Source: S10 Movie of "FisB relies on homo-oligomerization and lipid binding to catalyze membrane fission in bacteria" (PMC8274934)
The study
FisB is a membrane protein of Bacillus subtilis needed for the membrane fission step that ends engulfment of the developing spore. The authors ask what determines where FisB goes in the cell and how it moves.

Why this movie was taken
It is part of a test of whether the cell wall synthesis machinery influences FisB motion. It is a crop of one live B. subtilis cell (strain BMB014) from a larger field (S9 Movie). GFP-FisB was induced with IPTG in CH medium, and 50 µg/ml fosfomycin, which inhibits cell wall synthesis, was added 45 min before imaging and kept in the PBS agarose pad. Companion movies show untreated cells, and cells expressing GFP-Mbl with and without the drug. Single panel, greyscale: bright is mGFP-FisB. TIRF microscopy, 488 nm excitation, 100 ms exposure; the parent movie was taken at 1 frame/s. The file has 20 frames; no clock is visible. The caption gives a 5 µm scale bar.

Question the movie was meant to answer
How is the GFP-FisB signal distributed, and does it move, when cell wall synthesis is inhibited?

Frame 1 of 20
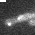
FisB is a membrane-anchored protein with a large domain outside the cytoplasm. In sporulating B. subtilis, the mother cell makes it, and it gathers where the engulfing membrane must pinch off to free the forespore. Here IPTG drives GFP-FisB in CH medium, apparently without an engulfment neck to collect at, so its distribution reflects how it behaves in ordinary cell membrane. MreB-family filaments such as Mbl are known to travel around the cell because wall synthesis pushes them. Fosfomycin blocks MurA, the first committed step in making wall precursors. If FisB rode on that machinery, its clusters should stall; if it diffuses in the membrane, they should keep moving.

After 45 min of drug, GFP-FisB is still in two kinds of pool. One compact, very bright focus sits near the far end of a dimly labelled cell region, probably many molecules clustered below the resolution limit. A broader bright patch lies where this region meets a more strongly labelled one, whose surface carries mottled signal, probably small clusters and dispersed protein blurred by motion within each exposure. Inhibiting wall synthesis has therefore not abolished clustering here. One frame cannot show whether either pool moves.

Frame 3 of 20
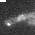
GFP-FisB remains mobile with wall synthesis inhibited. The broad patch where the two cell regions meet now looks like several small clusters rather than one. It resolves into separate foci in frame 2, and a frame later one of them has gone from its place, another has softened, and the brightest lies near the opposite flank of the cell. If the crop keeps the parent movie's 1 s interval, such changes are probably too fast for wall-driven transport, since MreB filaments in B. subtilis move at about 37 nm/s (PMC7468405). Random diffusion in the membrane fits better, although spots cannot be matched with certainty between frames, and clusters may also form or disperse.

The intense focus near the far end stays compact but is not still: it shifts by about 0.04 µm and then by about 0.14 µm, while the cell itself does not drift. Its larger step is already beyond the pace of the wall machinery, so this FisB probably also diffuses, perhaps with less freedom than the junction clusters; three frames are too few to say. The mottled surface signal changes pattern and dims, probably mainly through bleaching.

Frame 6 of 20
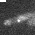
GFP-FisB near the cell end does not stay in one stable assembly. In frame 4 the intense focus becomes two-lobed, in frame 5 a dimmer, wider patch, and by frame 6 several weak spots remain in the same end region. It was probably a few small mobile clusters that briefly overlapped and then moved apart, staying near the pole. A cluster breaking up, or one diffusing around the curved pole out of the thin TIRF layer, would look similar. Bleaching alone would not spread the signal.

Over the same frames, FisB at the poleward edge of the junction sharpens into a compact focus, the brightest in the cell by frame 6. It appears about 0.2 µm nearer the flank in frame 5 than in frame 4, then holds its place to frame 6, while a softer focus deeper in the patch stays within about 0.2 µm throughout. Clusters have probably met at the flank or moved into the illuminated layer. FisB thus takes uneven steps, some large and some close to zero, and pole and junction share no direction, which favours diffusion over transport by the inhibited wall machinery.

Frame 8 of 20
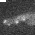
GFP-FisB clusters keep wandering with wall synthesis inhibited, and this interval offers the clearest candidate so far for following one. The bright focus on the junction's flank persists through all three frames and shifts in two successive steps toward the cell end, of about 0.13 and 0.24 µm, dimming and broadening by frame 8. It covers roughly 0.37 µm, over a third of a cell width. If frames are 1 s apart, that is about five times the 37 nm/s measured for MreB filaments (PMC7468405), as expected for a small diffusing cluster. Two steps in the same direction are too few to indicate directed transport.

Near the pole, FisB condenses again from weak spots into a short, elongated focus at the tip, while a dimmer spot stays on the flank. This supports small clusters meeting and separating within the end region, although movement into the TIRF layer could also brighten them. Another compact focus appears within the junction patch by frame 8, either a cluster that moved within the patch or a new arrival. FisB clustering and motion therefore both continue in the presence of the drug.

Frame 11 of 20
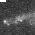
FisB clusters keep moving in the drug-treated cell without holding a course. The junction-flank focus that had stepped toward the cell end is gone from that spot by frame 9, and two softer foci lie closer together nearer the junction. If one is the same cluster, it has reversed, by nearly 0.5 µm in one frame, as diffusion predicts and steady transport does not, though identity is uncertain. Frame 10 shows one dominant focus there and frame 11 a bright focus beside a weaker one, so two clusters probably met or overlapped below the resolution limit and then separated. Stable fusion looks unlikely, but one may simply have left the TIRF layer.

At the pole, two lobes persist through frames 9 and 10, then give way to a single compact, intense focus at the very tip, where the elongated focus of frame 8 lay and about 0.8 µm, nearly a cell width, from where the intense focus sat at the start. A weak spot now marks that earlier site on the flank. FisB thus shifts between places within the cap and can return to one of them, so the local clusters may be loosely confined there, perhaps by the curved membrane, while still rearranging. Nothing here suggests that blocking wall synthesis has frozen them.

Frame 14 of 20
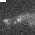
The FisB clusters at the cell end again gather and spread in the drug-treated cell, without settling into one assembly. The compact tip focus becomes an elongated band reaching the weaker flank spot in frame 12, a tight focus again in frame 13, and a broad, dimmer patch in frame 14. The band is probably several small clusters lying close together along the curved cap, since one cluster would have to diffuse very fast to smear that far in 100 ms. The junction focus stays sharp in frame 14, so loss of focus across the field does not explain the polar spreading.

At the junction, the brightest focus lies successively nearer the pole in frames 12 and 13 and nearly stops by frame 14. Its first step may not be travel: frame 11 already had a weaker focus close to that place, which could have brightened as its neighbour left or faded. A separate focus appears on the poleward side in frame 14. That FisB may have left the junction pool, whose signal extended this way in frames 12 and 13, or brightened where faint signal already lay in frame 11. Such uneven changes still fit diffusing clusters better than steady transport.

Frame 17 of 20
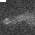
FisB at the junction loses its dominant cluster in the drug-treated cell, so the near-stop noted at frame 14 was not lasting immobilisation. The focus stretches into two lobes in frame 15, is a single dimmer spot on the opposite side of the patch in frame 16, and by frame 17 only weak mottled signal remains. Its clusters probably separated and then dispersed or diffused around the cell out of the TIRF layer. Bleaching may add to the dimming, but would not produce the split. The small poleward focus also fades and spreads, with no sign of steady travel.

At the pole, the broad patch resolves into a chain of spots along the curved cap, then into two main foci near opposite flanks in frame 17. This supports several small clusters sharing the end region, and sharp polar foci argue against defocus as the cause of the junction loss. FisB still clusters and rearranges with wall synthesis inhibited.

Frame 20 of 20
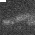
FisB keeps gathering and dispersing through the end of the movie, with wall synthesis still inhibited. At the pole, the two flank foci give way to a band along the cap in frame 18, a compact bright focus on one flank in frame 19 and a broad, dim patch in frame 20, again probably small clusters meeting and parting.

Between pole and junction, FisB brightens into a focus in frame 18 at the place where the small poleward focus had faded by frame 17. It is probably the same cluster coming back into the TIRF layer, or FisB gathering again at that site, rather than a new arrival from afar. It then shifts toward the pole in two steps of about 0.11 µm each while fading. Two such steps are within reach of diffusion, and they run along the cell, whereas MreB-family filaments are known to circle it. The junction keeps only diffuse, mottled signal.

This cell therefore shows FisB clustering and moving without apparent need for ongoing wall synthesis. The companion crops support that reading: GFP-Mbl is immobile under the drug, so the drug worked on the wall machinery there, while FisB changes its pattern about as quickly in an untreated cell as here.

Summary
FisB is a membrane-anchored protein that diffuses and forms clusters. During sporulation it gathers at the engulfment neck; here it was induced in cells with no apparent neck, 45 min into fosfomycin treatment. The 20 frames span about 19 s if the crop keeps 1 frame/s, as the companion untreated crop does. Sizes use the 5 µm bar of the large-field movies, by which the crop's own bar is only about 1 µm.

At 0 s GFP-FisB formed an intense focus near the cell end and a bright patch at the junction with a more strongly labelled region, over dim, mottled signal. By about 5 s (frame 6) the polar focus had given way to several weak spots, while a compact focus lay on the junction's flank. Polar FisB then repeatedly condensed (frame 11, about 10 s) and spread (frame 14, about 13 s). The junction focus shifted, apparently reversed and split, and was gone by frame 17 (about 16 s). A small focus between pole and junction appeared in frame 14, faded by frame 17 and brightened again at the same place in frame 18. By frame 20 (about 19 s) polar FisB was broad and dim and the junction mottled. Bleaching probably caused most of the overall dimming, which is alike in the treated and untreated fields, but not the rearrangements.

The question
With wall synthesis inhibited, GFP-FisB is distributed as a few bright clusters near the pole and junction, over weaker dispersed signal, and it moves. Frames 1, 6, 11 and 14 show foci changing place, number and brightness; frames 6 to 8 give the best candidate for following one cluster, about 0.37 µm in two frames, and frames 8 to 11 its possible reversal. That is about 0.18 µm/s, against 37 nm/s for MreB filaments (PMC7468405). Irregular motion fits diffusion better than steady transport, though spots cannot be matched with certainty and some may enter or leave the TIRF layer.

The companion crops supply the comparison. The FisB pattern correlates with itself at 0.70 after one frame and 0.47 after five here, and at 0.70 and 0.46 in the untreated cell. GFP-Mbl falls from 0.91 to 0.74 without the drug but stays at 0.97 with it, so fosfomycin stops Mbl and leaves FisB moving. This argues that wall synthesis does not drive FisB. It rests on one crop per condition; tracking many cells would be needed to exclude a modest slowing.

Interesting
1. FisB foci are present in the end region throughout while rearranging within it (frames 1, 6, 11, 14, 20), and the tip focus of frame 8 recurs at the same place in frame 11. Curvature or anionic lipids, which FisB is known to bind in vitro, might retain them, or the cap may simply limit their spread. Retention is only moderately sure, its cause unknown. Tracking against simulated diffusion on a capped rod, and lipid-binding or lipid-synthesis mutants, would test this.

2. Polar foci seem to merge and separate (frames 6, 11, 14). Clusters may meet without fusing, or reversibly assemble. I am fairly sure of the rearrangement, not of the mechanism. Faster imaging, with calibrated brightness and photobleaching counts, could distinguish them.

3. FisB is initially concentrated at the junction (frame 1), foci recur at its poleward edge until frame 16, and diffuse signal persists there (frame 20). This could be a septum or neighbouring pole attracting FisB, or two membranes overlapping. Confidence is low. A membrane dye and FtsZ marker would identify the site, and signal normalised to membrane would show true enrichment.

